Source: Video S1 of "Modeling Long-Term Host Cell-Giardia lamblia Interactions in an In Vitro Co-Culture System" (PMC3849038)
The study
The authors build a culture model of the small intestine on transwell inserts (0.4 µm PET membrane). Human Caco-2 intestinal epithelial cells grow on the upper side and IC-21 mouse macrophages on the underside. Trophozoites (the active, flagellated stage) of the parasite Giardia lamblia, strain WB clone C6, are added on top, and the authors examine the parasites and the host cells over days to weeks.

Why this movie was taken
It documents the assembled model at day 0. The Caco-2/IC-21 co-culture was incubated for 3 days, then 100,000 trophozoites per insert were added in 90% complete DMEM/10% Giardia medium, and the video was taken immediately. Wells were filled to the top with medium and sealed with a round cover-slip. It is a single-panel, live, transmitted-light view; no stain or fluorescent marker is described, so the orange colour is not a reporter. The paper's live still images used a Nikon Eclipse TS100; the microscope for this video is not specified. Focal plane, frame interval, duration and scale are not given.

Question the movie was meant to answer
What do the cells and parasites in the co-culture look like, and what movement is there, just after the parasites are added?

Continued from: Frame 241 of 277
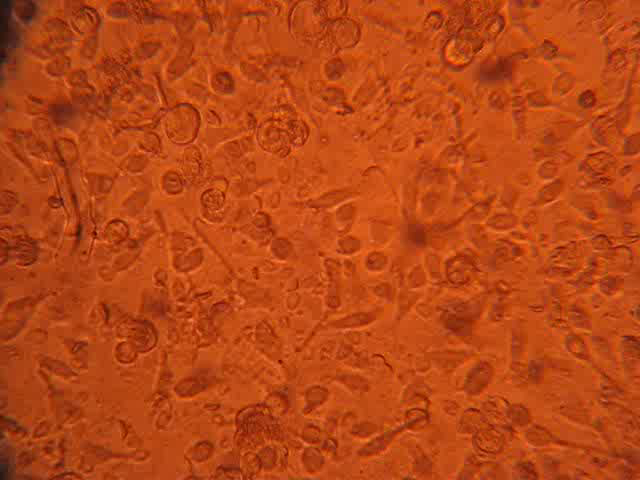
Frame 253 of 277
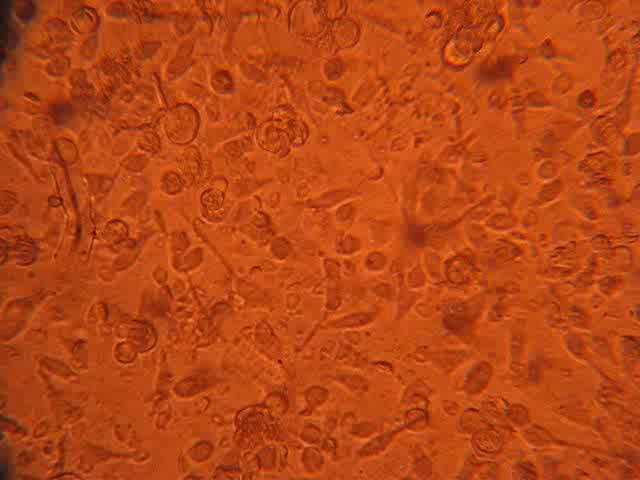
The small motile bodies, probably trophozoites, keep rolling and moving on, and one suspected of being debris now joins them. The wavy crescent on open ground broadens into an oval with one dark edge while staying in place, which fits a flattened parasite turning toward face-on; debris there now looks less likely.

At the central spindle cell's tip, the arc thins by mid-interval, then curls into a small hooked outline farther from the cell. Beside the large, smooth round cell, the oval turns to a dark loop and pales to a faint outline by the end, as it has on earlier turns. Left of the paired round cells, another body broadens again.

Farther right, the teardrop-shaped cell loses its inner ring while its long process holds still, and a bright-edged body comes out along that process. This continues the straight course of the swimmer that approached the cell, so a parasite has probably crossed over it; engulfment would have kept the body within the cell outline. Left of the lower-right oval cell, the long-resident body is now a pale oval and has begun to shift away from the spot it held.

No capture or process retraction is evident.

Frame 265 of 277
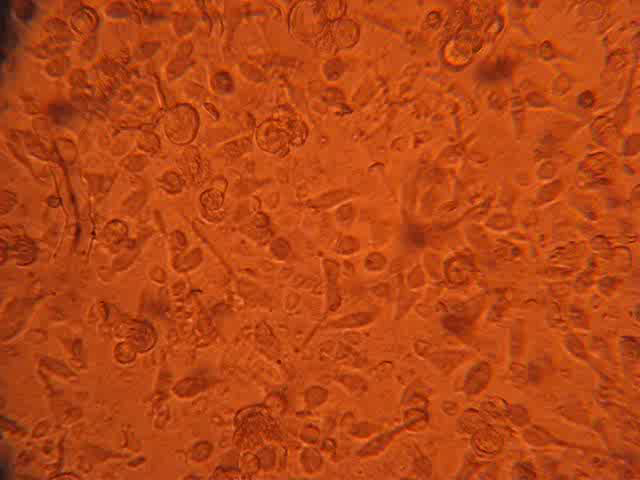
The small motile bodies, probably trophozoites, keep rolling along their paths, so exploration continues with no settled attachment. Beyond the central spindle cell's tip, the hooked outline curls, then lies as a dark arc farther out at the end; over its recent turns this parasite has left the cell behind. The body on open ground keeps its curved edge through most of the interval, then pales to a thin outline in place, as a slight tilt could produce. Left of the paired round cells, another narrows again.

Beside the large, smooth round cell, the faint outline curves and then sharpens into a dark lens at the end, the same parasite coming edge-on again a little farther along the cell's flank. Beside the dark star-like cell's process, a thin dash becomes a small oval lens; it lies in line with the body that crossed this cell, which has therefore probably come out on the far side. On the right, the swimmer that passed over the teardrop-shaped cell keeps going along that cell's process.

The long-time resident by the lower-right oval cell has moved off by about a body length. The spread host cells stay anchored, with no evident capture.

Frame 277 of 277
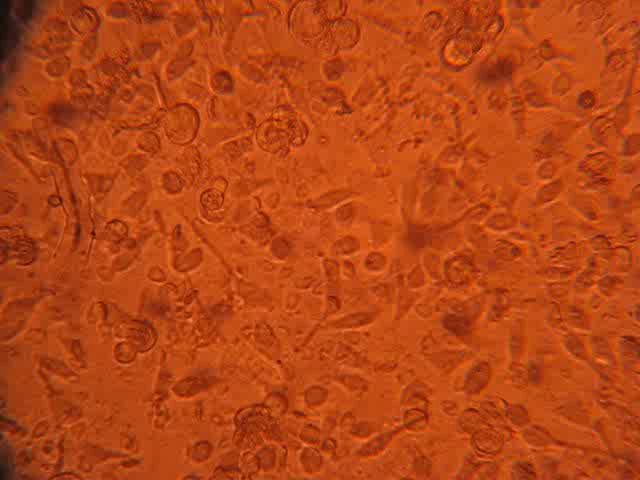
The small motile bodies, probably trophozoites, are still rolling and moving as the movie ends. Beside the large, smooth round cell, the sharp lens curves into a hook, pales to a faint outline, then returns as a dark, nearly upright lens. This one parasite has crept about three body lengths along the cell's flank since it first came into view. On open ground, the pale body darkens into a curved lens, then fades to a faint outline in the same place, so it has probably rolled face-on rather than left. A body near the dark blurred patch at upper left likewise pales as it draws away from that patch. At the lower part of the upright process below the centre, a dark curved body turns; it has slipped down that process but stayed beside it throughout.

The host cells remain anchored: between early and late frames they shift by less than a fortieth of a parasite's length, with no evident capture or retraction. This day-0 view therefore shows movement mainly in the probable parasites, some travelling several body lengths in different directions and others turning at one spot. Stable disc attachment and barrier effects remain untested here.

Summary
This culture places Caco-2 epithelial cells above IC-21 macrophages on a porous membrane, with Giardia trophozoites newly added on top. The parasites swim with flagella and can grip surfaces with a ventral disc. No time scale is given, so frames serve as times.

At frame 1, spread spindle-shaped and branched cells lie among round cells and clusters without a closed sheet in view. They remain anchored through frame 277, with no evident retraction or engulfment.

Small motile bodies, probably trophozoites, move from the first frames. At least ten travel slowly along smooth paths, in different directions at once, while alternating between broad and narrow profiles. The faster ones advance one body length in about 25–35 frames, and most travellers turn edge-on about every 9–12 frames. One runs from the upper grainy cells to the central spindle cell by frame 145; another creeps about three body lengths along the large, smooth round cell between frames 37 and 277; a third passes over a teardrop-shaped cell near frame 241. Others turn slowly beside one host cell for most of the movie. Apparent disappearances are often a parasite rolling face-on, and no attachment is proven.

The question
The movie largely answers the question. Frames 1 and 277 show what the co-culture looks like: anchored spindle-shaped, branched, round and clustered cells that keep their arrangement, with small oval or crescent-shaped bodies between them. Movement belongs to those small bodies, which roll as they travel; frames 97–157 around the central spindle cell show this best. They are probably trophozoites because they roll rhythmically and take different courses at once, which neither a current nor a focus shift would produce, while host cells stay fixed.

Cell identities remain uncertain without markers, since shape alone cannot separate Caco-2 from IC-21 cells or resting parasites from small host cells. Flagella and discs are not resolved, and true speed needs time and length scales.

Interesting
1. Travelling parasites roll with a steady rhythm, each at its own rate. The flagella may drive both rotation and forward motion; other work proposes that the anterior pair rotates the cell and the ventral pair moves it forward (PMC3150270). Confidence is high for rolling during travel, low for the flagella responsible. High-speed imaging with a known frame rate would test it.

2. Parasites fall into two groups: travellers, and slow turners that stay beside one host cell. The slow group could be probing, weakly attached or unhealthy. Confidence is moderate for two behaviours, low for the cause. One resident beside the lower-right oval cell moved off after about frame 230, so staying was reversible. A labelled disc and a gentle wash-off assay could separate these.

3. Several parasites pass along or over host cells, yet the spread, possibly macrophage-like cells show no visible response. The membrane may separate them, since its 0.4 µm pores are far smaller than a trophozoite, or the movie may be too short. Confidence is moderate for no response in this plane, low for the cause. Cell-type staining, z-stacks and longer imaging with parasites on either side would test it.

